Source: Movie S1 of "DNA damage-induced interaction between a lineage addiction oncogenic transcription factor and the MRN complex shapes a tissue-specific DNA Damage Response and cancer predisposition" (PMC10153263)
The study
The authors ask whether MITF, a transcription factor of melanocytes and melanoma cells, influences how cells respond to and repair DNA damage. Here they use U2-OS human cells, which lack endogenous MITF, and damage DNA in a defined area of the nucleus with a laser.

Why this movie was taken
It follows MRE11, one of the three proteins of the MRN (MRE11-RAD50-NBS1) DNA repair complex, in live cells. Green is GFP-tagged MRE11; MITF itself is not visible. Left panel (MRE11): presumably the empty-vector control; right panel (MRE11+MITF): cell co-expressing HA-tagged MITF. Cells were pre-sensitised with Hoechst 33342 and irradiated along lines in the nucleus with a 750 nm near-infrared laser on a confocal microscope. The printed clock (read as min:s) runs from -00:08 to 02:00; negative times are presumably before irradiation. There are 52 frames, so about 2.5 s apart. No scale bar is shown.

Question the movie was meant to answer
How does the distribution of MRE11 in the nucleus change over time after laser irradiation, if at all, and does it differ between cells with and without MITF?

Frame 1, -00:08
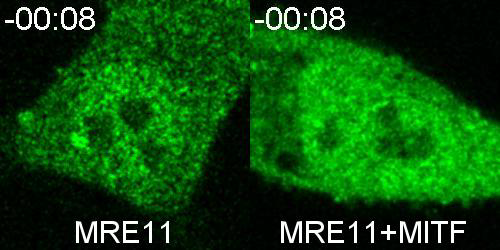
MRE11 is the nuclease of the MRN complex, which recognises broken DNA ends; RAD50 tethers them, and NBS1 helps bring in the kinase ATM. In other work, MRN reaches breaks within seconds to minutes, and binding of NBS1 to phosphorylated MDC1 on γH2AX chromatin then holds more of it around the break. The laser, with Hoechst sensitising the DNA, will create dense damage along lines in the nucleus, so GFP-MRE11 that is captured there should build up as stripes. Comparing the two cells asks whether MITF changes that capture.

Before irradiation, neither nucleus shows a stripe, and MRE11 is spread through the nucleoplasm, probably as a mostly mobile pool. It is sparse in the rounded nucleoli, two or three in each cell. GFP signal also fills the cytoplasm, so the nuclear border is faint; overexpression may have exceeded the available partners, since NBS1 normally helps bring MRE11 into the nucleus. The control cell has one compact bright patch beside a nucleolus, which predates the laser and could be a spontaneous repair focus, a PML-body association or an aggregate. The MITF cell is brighter and smoother, probably from higher expression or different detector settings, so stripes must be judged against each cell's own nucleoplasm.

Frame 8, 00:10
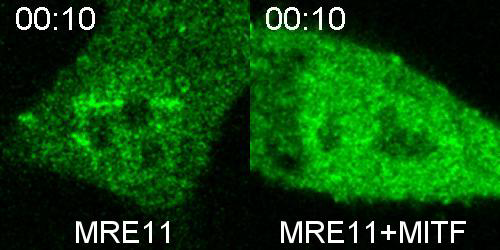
MRE11 is already being captured on the damaged chromatin of both nuclei within seconds of irradiation, but far more conspicuously in the control. There, enrichment begins at 2-5 s, is distinct at 7 s and forms a narrow stripe by 10 s, about 1.5 times as bright as the surrounding nucleoplasm. This is fast enough for mobile nucleoplasmic MRE11 to bind as it diffuses past. In other work, PARP1 mediates the first accumulation of MRN at lesions (PMC6284507), and MDC1 on γH2AX then helps stabilise it there (PMC4693261); these frames cannot separate the two routes. The stripe breaks at a nucleolus, probably because little MRE11 is available there and the DNA is sparse, so less Hoechst-sensitised damage forms. The older patch persists beside another nucleolus.

In the MITF cell, single frames look even, yet MRE11 rises by about 12% along one line by 2-5 s, between the two nucleoli and beyond the large one, while parallel lines through the same nucleus do not change. Capture therefore starts without a clear delay, but lifts the line only about 1.2-fold above its bright free pool. MITF may weaken capture, but masking by that pool or less damage would look the same.

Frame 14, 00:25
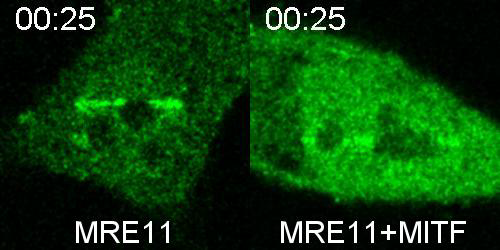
MRE11 keeps loading in both nuclei, and the track in the MITF cell becomes visible by eye. There, the segments beside and between the nucleoli stand out by 22-25 s at about 1.3 times their nucleoplasm, interrupted by the nucleoli as in the control. The weak line was already present in the first seconds, so this is growing contrast rather than late arrival. This cell was damaged and its MRE11 can bind, so MITF has not abolished recruitment here; weaker capture, a lower laser dose or masking by the large free pool could each keep its contrast low.

In the control, the stripe reaches about twice its nucleoplasm without lengthening or visibly widening, so MRE11 keeps loading onto chromatin within the original track rather than spreading outward. The nucleoplasm has dimmed by about a third, but the cytoplasm has dimmed equally and their ratio is unchanged, so bleaching explains it better than free MRE11 being drawn into the stripe. The older patch dims along with the nucleoplasm and stays about one and a half times as bright, so there is no sign of much MRE11 leaving it. The control bleaches faster than the MITF cell, which suggests that the two were imaged at different laser power and that their brightness cannot be compared directly.

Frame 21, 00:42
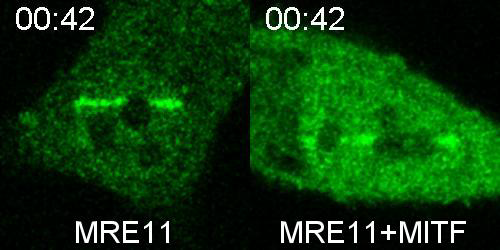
MRE11 keeps accumulating on damaged chromatin in both nuclei. In the control, the stripe holds its brightness while bleaching removes about a fifth more of the cell's GFP signal, so the bound share is still growing, from about 2.0 to 2.5 times the nucleoplasm. Newly arriving, less bleached molecules are probably replacing what is lost. The nucleolar gap does not fill, consistent with little accessible damaged DNA there.

With MITF, the segments rise more modestly, from about 1.3 to 1.4 times their nucleoplasm. The one beyond the large nucleolus, faintly enriched since the first seconds, is now the strongest and easy to see. All still lie along the original track, so more MRE11 is being held at the same lesions without visible spread. The nucleoplasm stays bright, so lack of free GFP-MRE11 is unlikely to limit loading; fewer available binding sites or weaker retention could, whether from MITF or lower damage. The large pool still masks part of the bound signal.

The older patch in the control is hard to pick out in single frames, but against its dimming nucleoplasm it is nearly as enriched as before, so it has bleached rather than dispersed.

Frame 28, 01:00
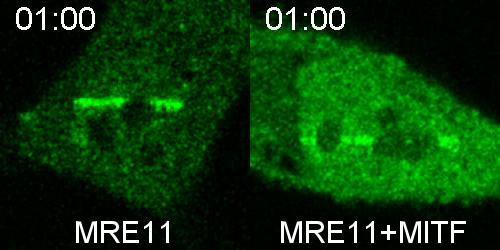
MRE11 binding is still gaining on release in both cells, though more slowly than in the first half minute. In the control, the stripe looks unchanged in brightness, length and nucleolar gap, but the free pool around it keeps bleaching, so its enrichment rises from about 2.5 to 2.8 times the nucleoplasm. A constant stripe in a fading cell implies that MRE11 is still being added. In other work, MRN components exchange at breaks, so fresh molecules may also replace bound ones; this movie cannot measure that turnover.

With MITF, MRE11 is held in the same three segments, including the short one between the nuclear edge and the small nucleolus, which has been present since about 25 s. Their enrichment edges up to about 1.5 times the nucleoplasm and has not caught up with the control. Because the two started together, a late start does not explain the difference; fewer binding sites or weaker retention would fit, through MITF or less damage. The bright unbound pool, however, would lower contrast even if similar amounts were bound, and the brightest parts of these segments reach the display limit, so their contrast is somewhat understated.

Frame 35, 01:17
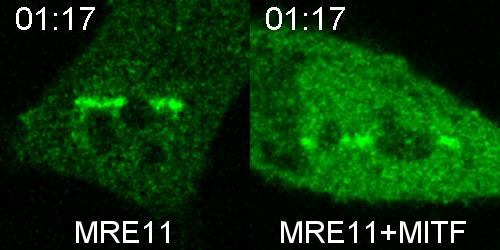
MRE11 is approaching balance between binding and release in both cells. In the control, it remains on the same two segments either side of the nucleolar gap, and its enrichment creeps up to about three times the nucleoplasm. With MITF, the three segments persist at about 1.5-1.6 times theirs. Their slightly clearer outline at 01:17 comes at least partly from a dimmer nucleoplasm, so that frame alone does not establish renewed loading.

The bound MRE11 does not visibly spread sideways in either nucleus, which suggests the lesions and chromatin that hold it stay largely in place. In other work, γH2AX and MDC1 can extend far along the DNA from a break, but over this short time any such extension is not resolvable here beyond the original stripe.

Each cell has followed a broadly similar time course relative to its own eventual level, and what separates them is how far MRE11 builds up over the free pool. Fewer sites, weaker retention or masking by the unbound pool all remain possible, and nothing indicates that repair has finished in either cell.

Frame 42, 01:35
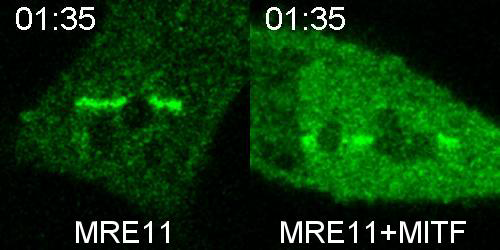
MRE11 is now near balance on the damaged chromatin of the MITF cell, with no gain or loss beyond the flicker between frames, and gains only slightly in the control. There, the same two segments persist either side of the nucleolar gap, at about 3.3 times the nucleoplasm. In the MITF cell, the three segments beside and between the nucleoli stay near 1.6 times theirs, and the nucleoli stay poor in MRE11 apart from one small spot on the damage track inside the large nucleolus. That spot was already slightly brighter than its nucleolus before irradiation and has since gained a little, so it is probably a small pocket of accessible, damaged chromatin.

By 95 s, neither cell shows a release phase, so the sites that hold MRE11 probably still exist. That fits other work in which MRN stays at breaks for many minutes, through ATM signalling and the start of end resection, though this movie reports neither activity.

The lower level in the MITF cell looks like a real difference in enrichment rather than a delay, but its larger unbound pool and possibly lower damage remain unresolved, and this is one cell per condition.

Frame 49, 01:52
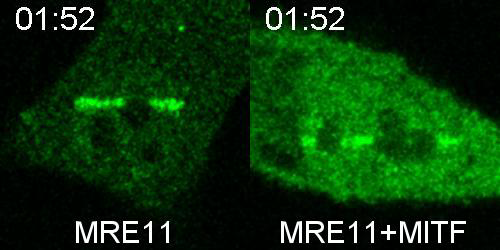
MRE11 stays in near balance between capture and release at the lesions in both nuclei, with no net change beyond flicker. The control keeps its two segments either side of the nucleolar gap, and the MITF cell keeps its three, at almost unchanged width. MRE11 is therefore still held without visible spread almost two minutes after irradiation.

The free pool of the MITF cell has hardly changed over this interval, and its segments do not gain clearly, so neither bleaching nor further loading is altering its contrast much now. The small spot inside its large nucleolus fades into the noise in some frames but is present when neighbouring frames are averaged, so a little MRE11 is being held on the track there too.

In the control, the older patch is visible again beside its nucleolus at 01:42 and 01:47, and remains about one and a half times as bright as the nucleoplasm, as before irradiation. That structure has therefore kept most of its MRE11 while the new stripe formed.

The MITF cell's lower contrast continues, but this adds no new way to separate weaker binding from masking or lower damage.

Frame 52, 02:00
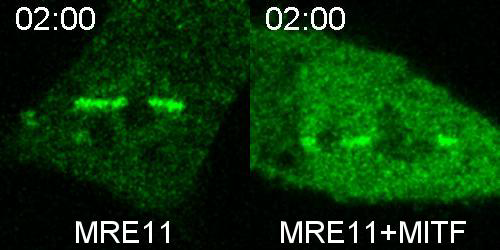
MRE11 is still held at the lesions in both nuclei when recording ends, with capture and release near balance. The control keeps two segments either side of its nucleolar gap, about 3.4 times as bright as the nucleoplasm, and the MITF cell keeps three at about 1.6 times, without loss or spread. Two minutes is probably too short to see MRN leave, so the movie does not test whether MITF changes later release or repair.

In the control, the older patch is again visible beside its nucleolus at 02:00, still enriched over the nucleoplasm to about the degree it was before irradiation, so it was not emptied to supply the stripe. In the MITF cell, the small spot inside the large nucleolus also remains, consistent with a little damaged chromatin there.

Overall, MRE11 capture begins at about the same time in both cells but reaches much higher contrast in the control. This fits MITF limiting the amount captured or retained, but one cell per condition, unequal free pools, different imaging brightness and possibly unequal damage prevent attributing the difference to MITF.

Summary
MRE11, the nuclease of the MRN complex, moves through the nucleoplasm until it is captured at broken DNA. Before irradiation (-00:08) it is diffuse in both cells, sparse in nucleoli, and also present in the cytoplasm.

Capture begins at 2-5 s in both cells. In the control, a narrow stripe split by a nucleolus is clear by 10 s, at about 1.5 times the nucleoplasm, and rises to 2.5 times by 42 s and about 3.3 by 90 s.

In the MITF cell, the early line is only about 1.2 times its brighter free pool and hard to see in single frames. Three segments are plain by 22-25 s and reach about 1.6 times the pool after a minute or more.

Both cells bleach, so a stripe of constant brightness means continued loading until about 80 s, then near balance between binding and release. Neither nucleus shows sideways spread or loss of bound MRE11. In other work, PARP1 mediates early MRN arrival (PMC6284507) and MDC1 on γH2AX helps hold it (PMC4693261); this movie shows neither.

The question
The movie clearly answers how MRE11 redistributes: in both cells it moves from a diffuse pool onto the damaged track within seconds and stays there for two minutes (compare -00:08, 00:10, 00:25, 01:00 and 02:00).

It only partly answers the MITF comparison. MRE11 starts to accumulate together in the two cells, and the MITF cell approaches its own final level no more slowly, but enrichment over the free pool ends near 3.4-fold in the control and 1.6-fold with MITF. This fits MITF limiting the amount captured or retained, without abolishing it. The companion RAD50 movie shows the same lower contrast with MITF, and in the NBS1 movie the MITF cell builds up more slowly. However, here there is one cell per condition, the MITF cell has a brighter free pool that can mask binding, the control bleaches about twice as much and was probably imaged differently, and the laser dose may differ, so the effect cannot be assigned to MITF.

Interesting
MRE11 enrichment is interrupted at nucleoli in both cells (clear at 01:00), except for a small spot inside the MITF cell's large nucleolus. Sparse DNA, little Hoechst-sensitised damage or poor MRE11 access could explain the gap. The gap is certain, its cause is not. Staining for γH2AX and a nucleolar marker after fixation would show whether breaks form there without MRE11.

In the control, a patch of MRE11 that predates the laser seems to fade as the stripe grows, yet it stays about 1.5 times as bright as the nucleoplasm throughout. Bleaching accounts for the fading, so new lesions did not visibly strip MRE11 from this structure, which may be a repair focus, PML body or aggregate. The patch was close to the display limit at first, so a small early loss could be hidden. Co-labelling PML and γH2AX would identify it, and bleaching it alone would show whether its MRE11 exchanges.

GFP-MRE11 fills the cytoplasm in both cells, perhaps because overexpression exceeds NBS1, which carries the nuclear import signal for MRE11 (PMC6315862). In the companion NBS1 movie, GFP-NBS1 is almost entirely nuclear, which fits. The cytoplasmic signal is clear, the explanation a guess. Co-expressing NBS1, or tagging endogenous MRE11, would test it and reduce the masking.

